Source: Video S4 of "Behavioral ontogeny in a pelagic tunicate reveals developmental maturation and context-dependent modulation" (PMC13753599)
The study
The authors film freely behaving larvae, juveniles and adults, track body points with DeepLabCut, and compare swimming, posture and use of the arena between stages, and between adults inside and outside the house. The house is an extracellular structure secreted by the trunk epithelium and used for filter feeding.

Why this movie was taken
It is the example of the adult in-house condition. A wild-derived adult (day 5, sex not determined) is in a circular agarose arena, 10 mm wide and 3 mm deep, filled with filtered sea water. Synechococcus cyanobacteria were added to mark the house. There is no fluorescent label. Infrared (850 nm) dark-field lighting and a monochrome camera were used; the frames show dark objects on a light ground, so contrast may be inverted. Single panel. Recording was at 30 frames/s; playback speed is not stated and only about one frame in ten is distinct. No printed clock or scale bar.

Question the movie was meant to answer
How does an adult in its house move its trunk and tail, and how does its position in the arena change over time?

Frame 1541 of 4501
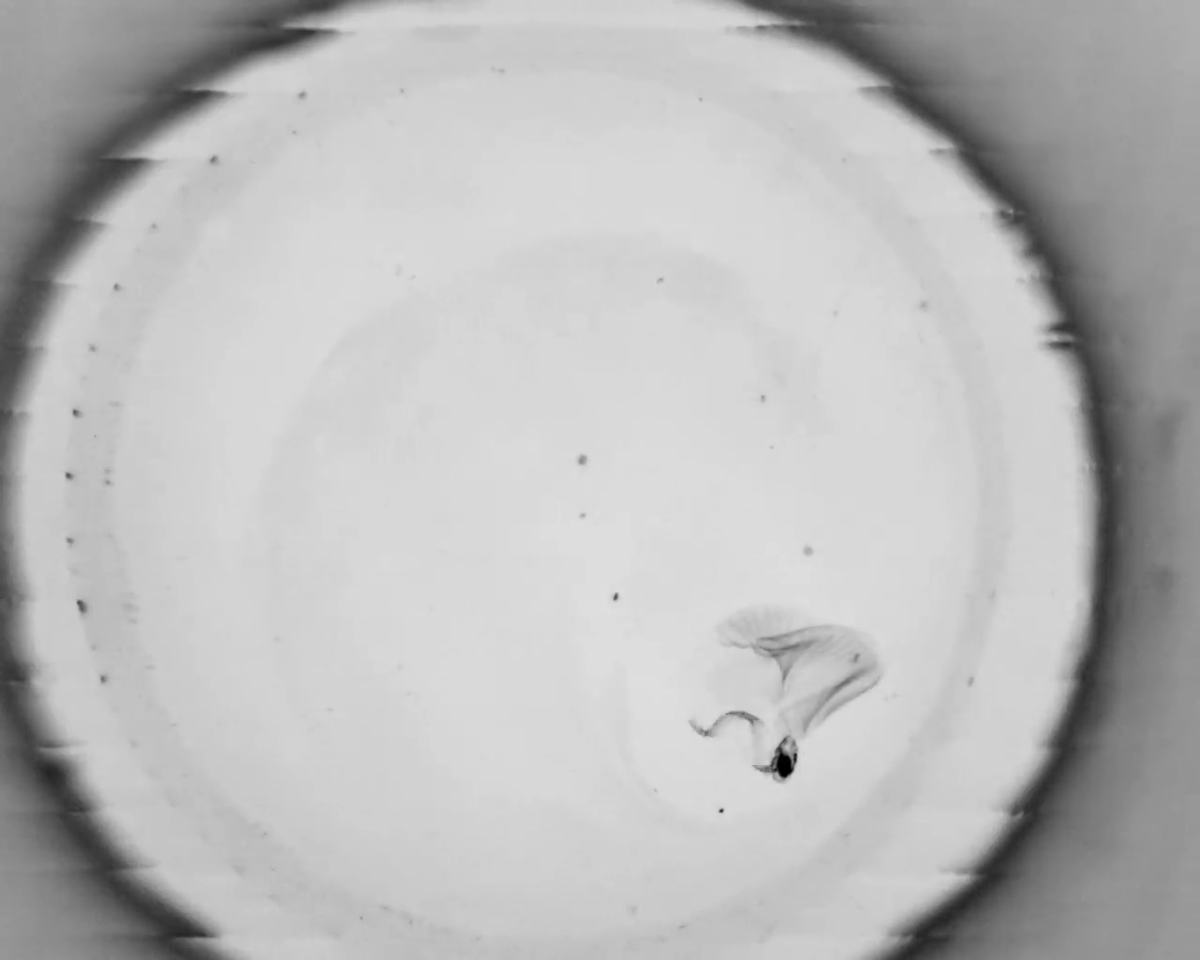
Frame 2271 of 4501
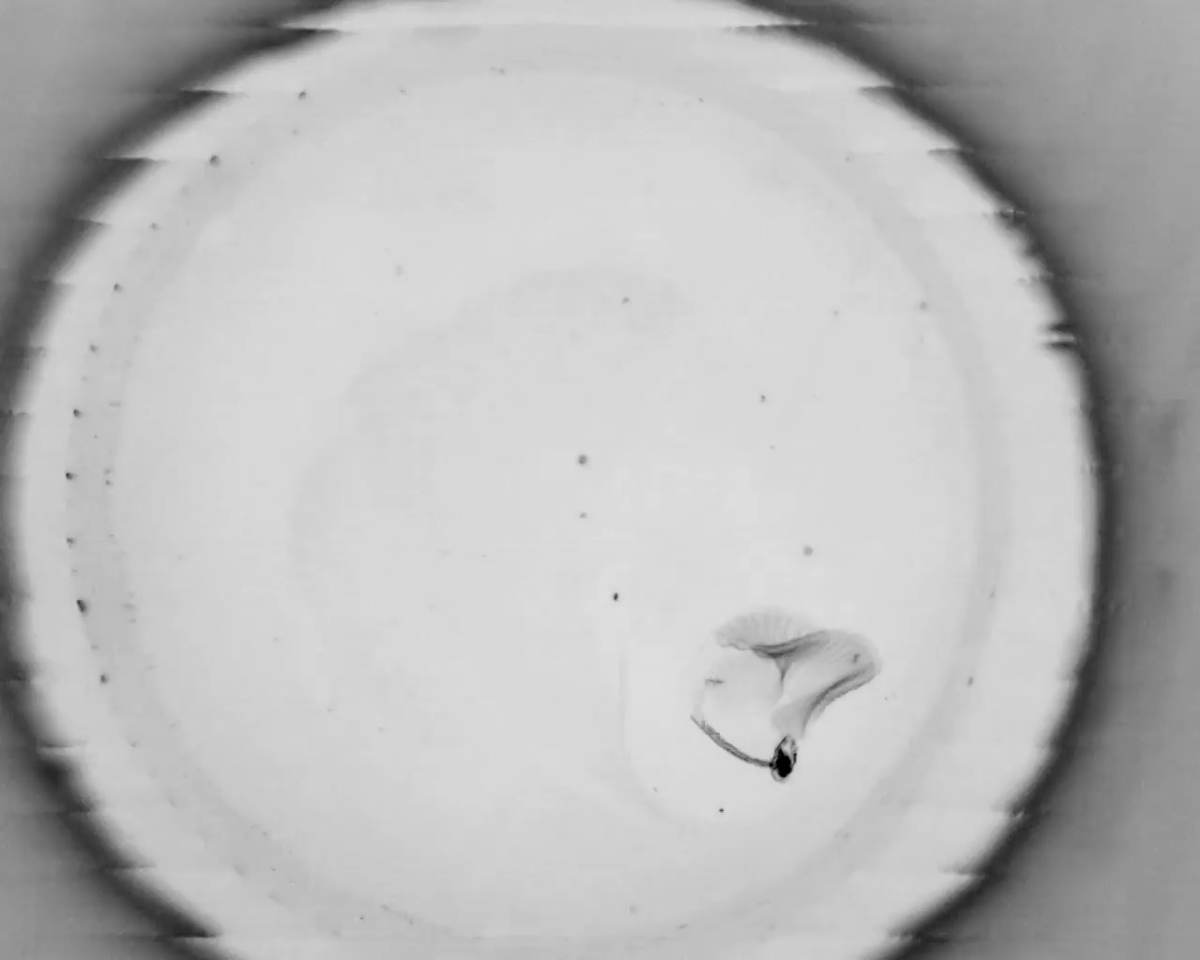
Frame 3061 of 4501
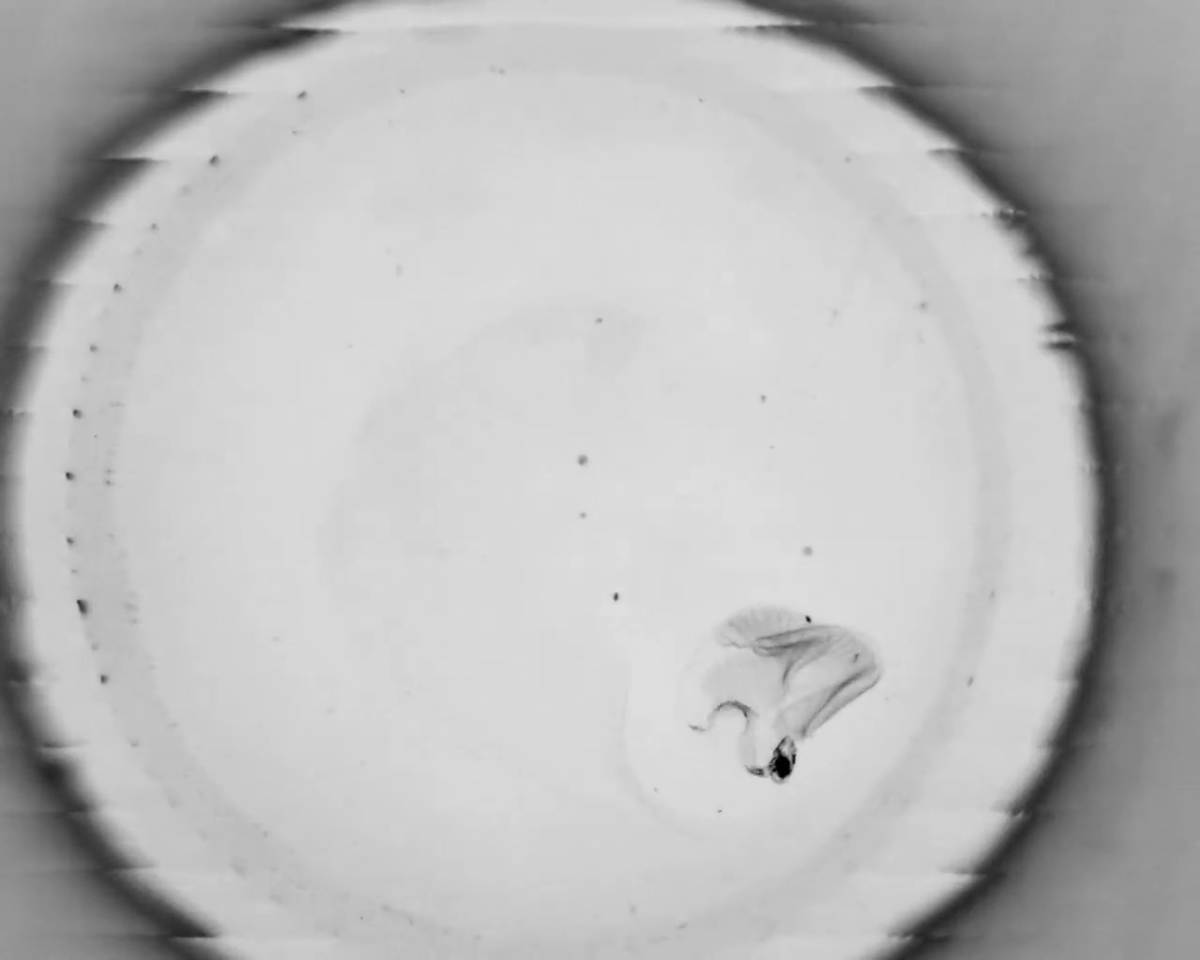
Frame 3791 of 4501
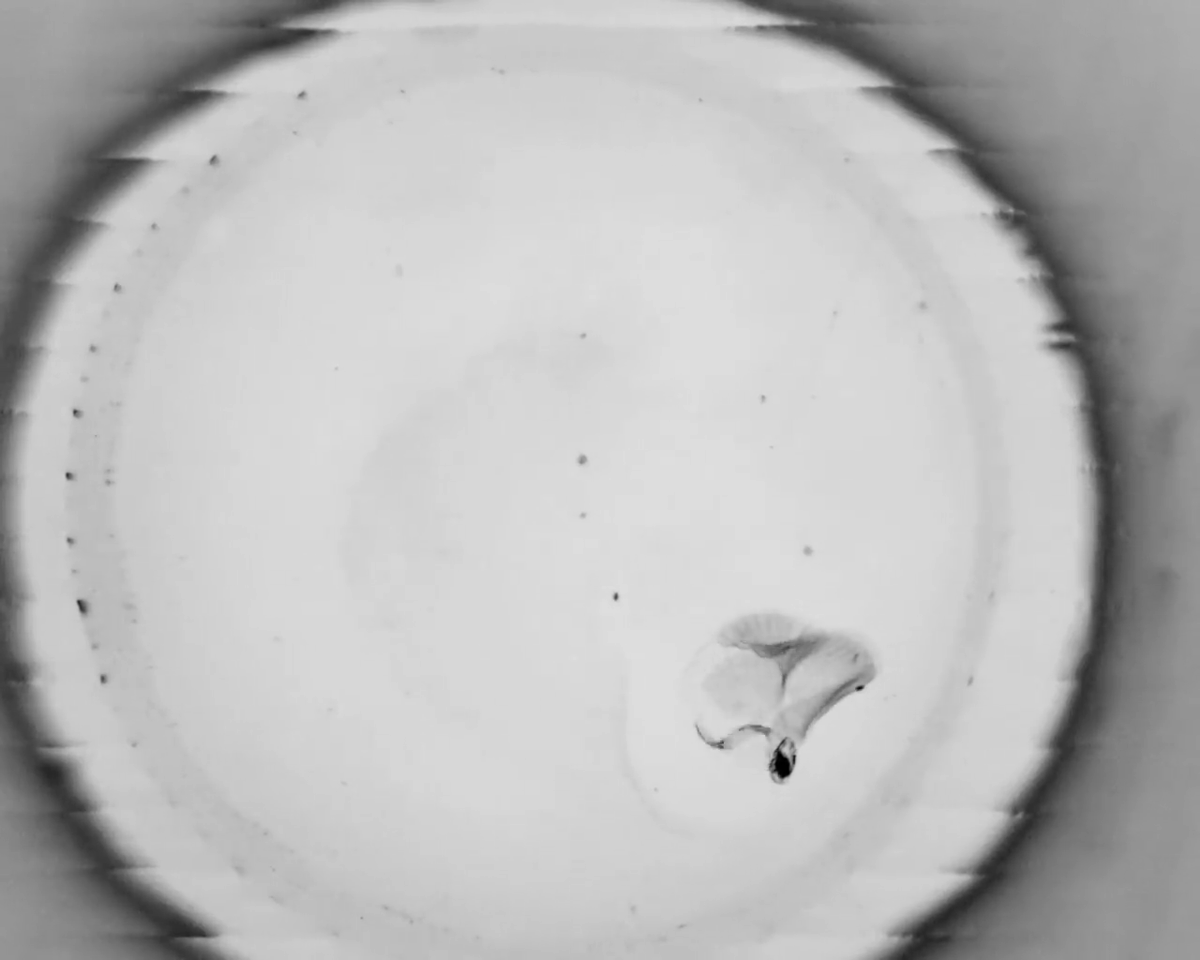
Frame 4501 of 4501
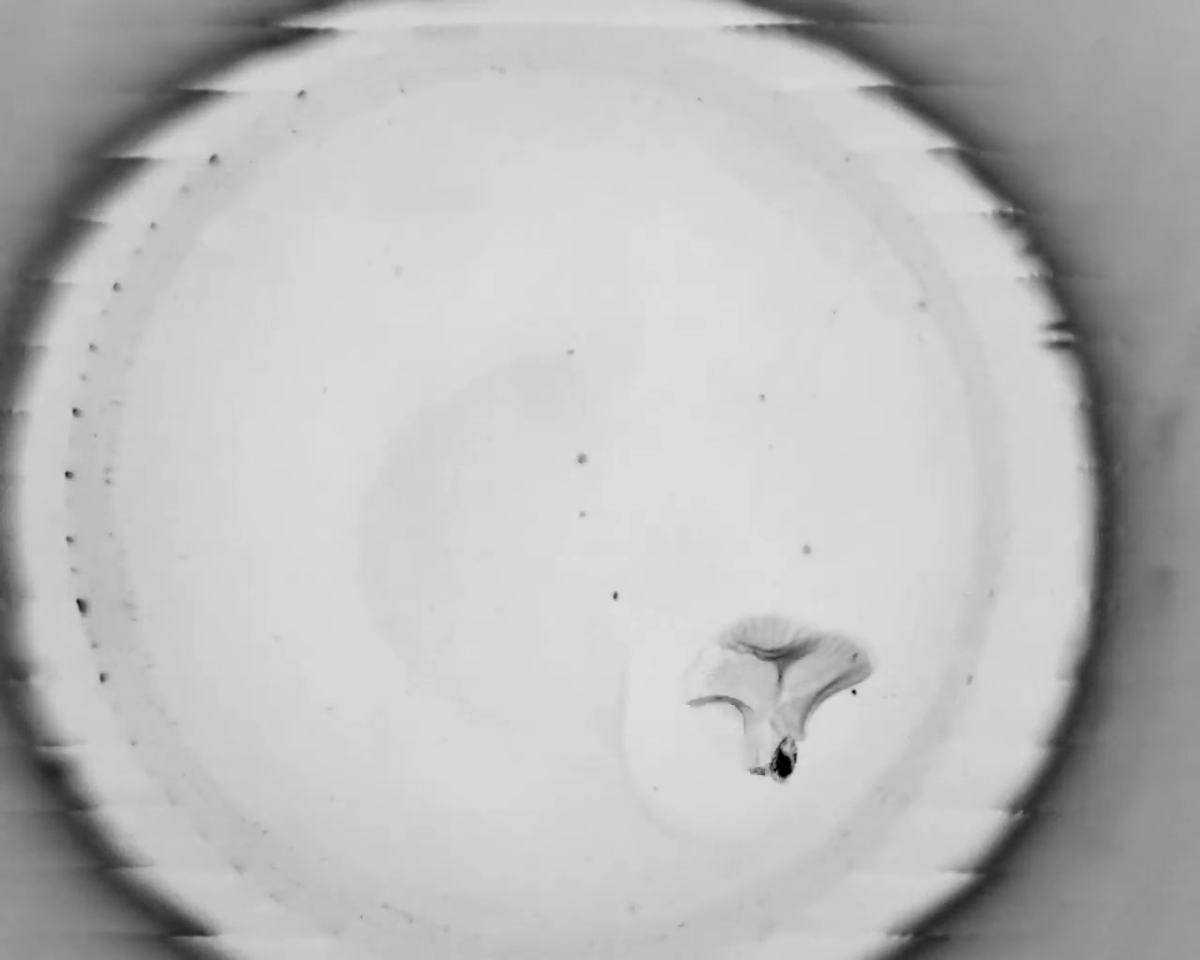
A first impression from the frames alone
Stops are suspended while a pellet-like knob protrudes, and the pellet leaves as they return. Seen: a dark knob stands out from about 2841 to 2993, visible as a dark step above the trunk in the kymograph. Fast cycling is absent for most of that time and resumes around release near 3001, with the pellet first in the house while the tail is at rest. Inference: rectal distension or defecation may inhibit the arrest programme, or sustained beating may help extrude the pellet. It is one event, and the later gap near 3670 had no visible pellet.

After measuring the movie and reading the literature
Tail stops skipped once before a pellet left
In one film of a tiny filter-feeding sea animal in its mucus house, a few regular tail stops were skipped as a faecal pellet (inferred) formed in the gut and returned just before it came out, but only 1 of 2 pellets showed this and other animals go as long without stopping when no pellet is seen, so it may well be coincidence.

An adult Oikopleura in its house pumps water with its tail and stops at intervals; each stop lets the house lose pressure, and here the filter folds and darkens. This stop-and-go pumping is established.

What speaks against a link comes first. The film holds two pellet releases and only one goes with a gap in stops. The test that would settle it, aligning many releases with stop times, cannot be run on these clips.

The first reader's event is in the pixels. After frame 2505 the animal stops about every 40 frames. Between 2817 and 2961 there is no full stop: 144 frames, the longest of 46 intervals, the next being 96. One weak, incomplete dip lies inside it at 2889. A dark knob builds above the gut mass from about 2817, stands apart by 2841, and vanishes in one step between 2993 and 3001. At 3001 a free pellet is in the tail chamber; it then rides over the filter and round the house. That the knob is a pellet in the rectum is inferred, strongly.

Two details change the story. Stops come back at 2961 with the knob still in place, and the pellet leaves during a tail stop, at the second resumed one. And an earlier pellet leaves at 849 while the tail is beating. Stops at 713 and 881 bracket it by 168 frames, like the following 192, 192 and 176. No stops were seen in frames 1-705, when that pellet may have been held, but the house filter was then almost unstained, so an empty new house explains this as well.

Other in-house clips show that long runs without stops need no visible pellet: about 300 frames in mmc23 and 600 in mmc24, with no knob in the frames viewed. Intervals in the main animal itself range from 32 to 408 before 2505. The gap's onset lies close to the knob's, about a 4% chance, but that test was chosen after the fact; a plainer window test gives 11%.

So the coincidence is real and its cause untested. I favour chance or a shared feeding state (75%) over inhibition by the gut (12%). The idea that beating extrudes the pellet has one release each way. The source paper, read whole with Figs S4, S5 and S7, reports neither defecation nor stop timing. The nearest opened paper describes the stops without this link; defecation-locomotion coupling is known in C. elegans (abstract only). The authors' deposited raw videos could supply more releases.

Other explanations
1. Pellet formation suppresses tail stops (about 12%). For: onset alignment; no stops in frames 1-705 (maximum score 0.39), when the first pellet may already have been held. Against: points a-e above; the house filter was hardly stained before about frame 500; and the knob spot brightened slowly from about 57 to 90 before 849, so it does not prove that a fixed pellet was there all along.
2. Sustained beating pushes the pellet out (about 4%). For: the 849 release occurs during beating. Against: the 3001 release occurs in a tail stop, after two stop onsets.
3. A tail stop or flow reversal frees the pellet (about 4%). For: 3001 falls in a stop, and flow reverses in stops (PMC10688231). Against: 849 falls in beating; 1 of 2 each way.
4. Sampling artefact or tail overlap (about 5%). Against: every-frame kymograph; the knob persists across tail positions and vanishes in one 8-frame step.

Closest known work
Nearest opened: PMC10688231 (passages). Same: O. dioica pumping broken by tail arrests, with house depressurisation and flow reversal. Left as new: only the timing of one run of skipped arrests beside one pellet; the passages found do not link arrests to defecation.
PMC3818322 (passages opened): pellet production as discrete events driven by gut filling; no tail-stop timing in the passages found.
PMC4657007 (abstract only): defecation coupled to directed locomotion in C. elegans over many cycles; same kind of idea, different animal, far stronger data.
PMC7347390 (abstract only): state-dependent motor coupling in C. elegans, an analogue.
Six searches (23-25, 36-38) found nothing linking defecation and tail arrest in appendicularians; older closed literature was not reachable.

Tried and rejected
Frame-hold artefact: no repeats. Early stops missed through trunk drift: trunk-registered score still gives none before 713. Gap near 3670 as a clean counterexample: contains a partial stop. Window test of stop count: 11%, not decisive. Automatic pellet detector: failed, since it also fires on many main frames before any release (105 before 841) and on tail parts in the other clips, so absence of pellets there rests on viewed frames only.

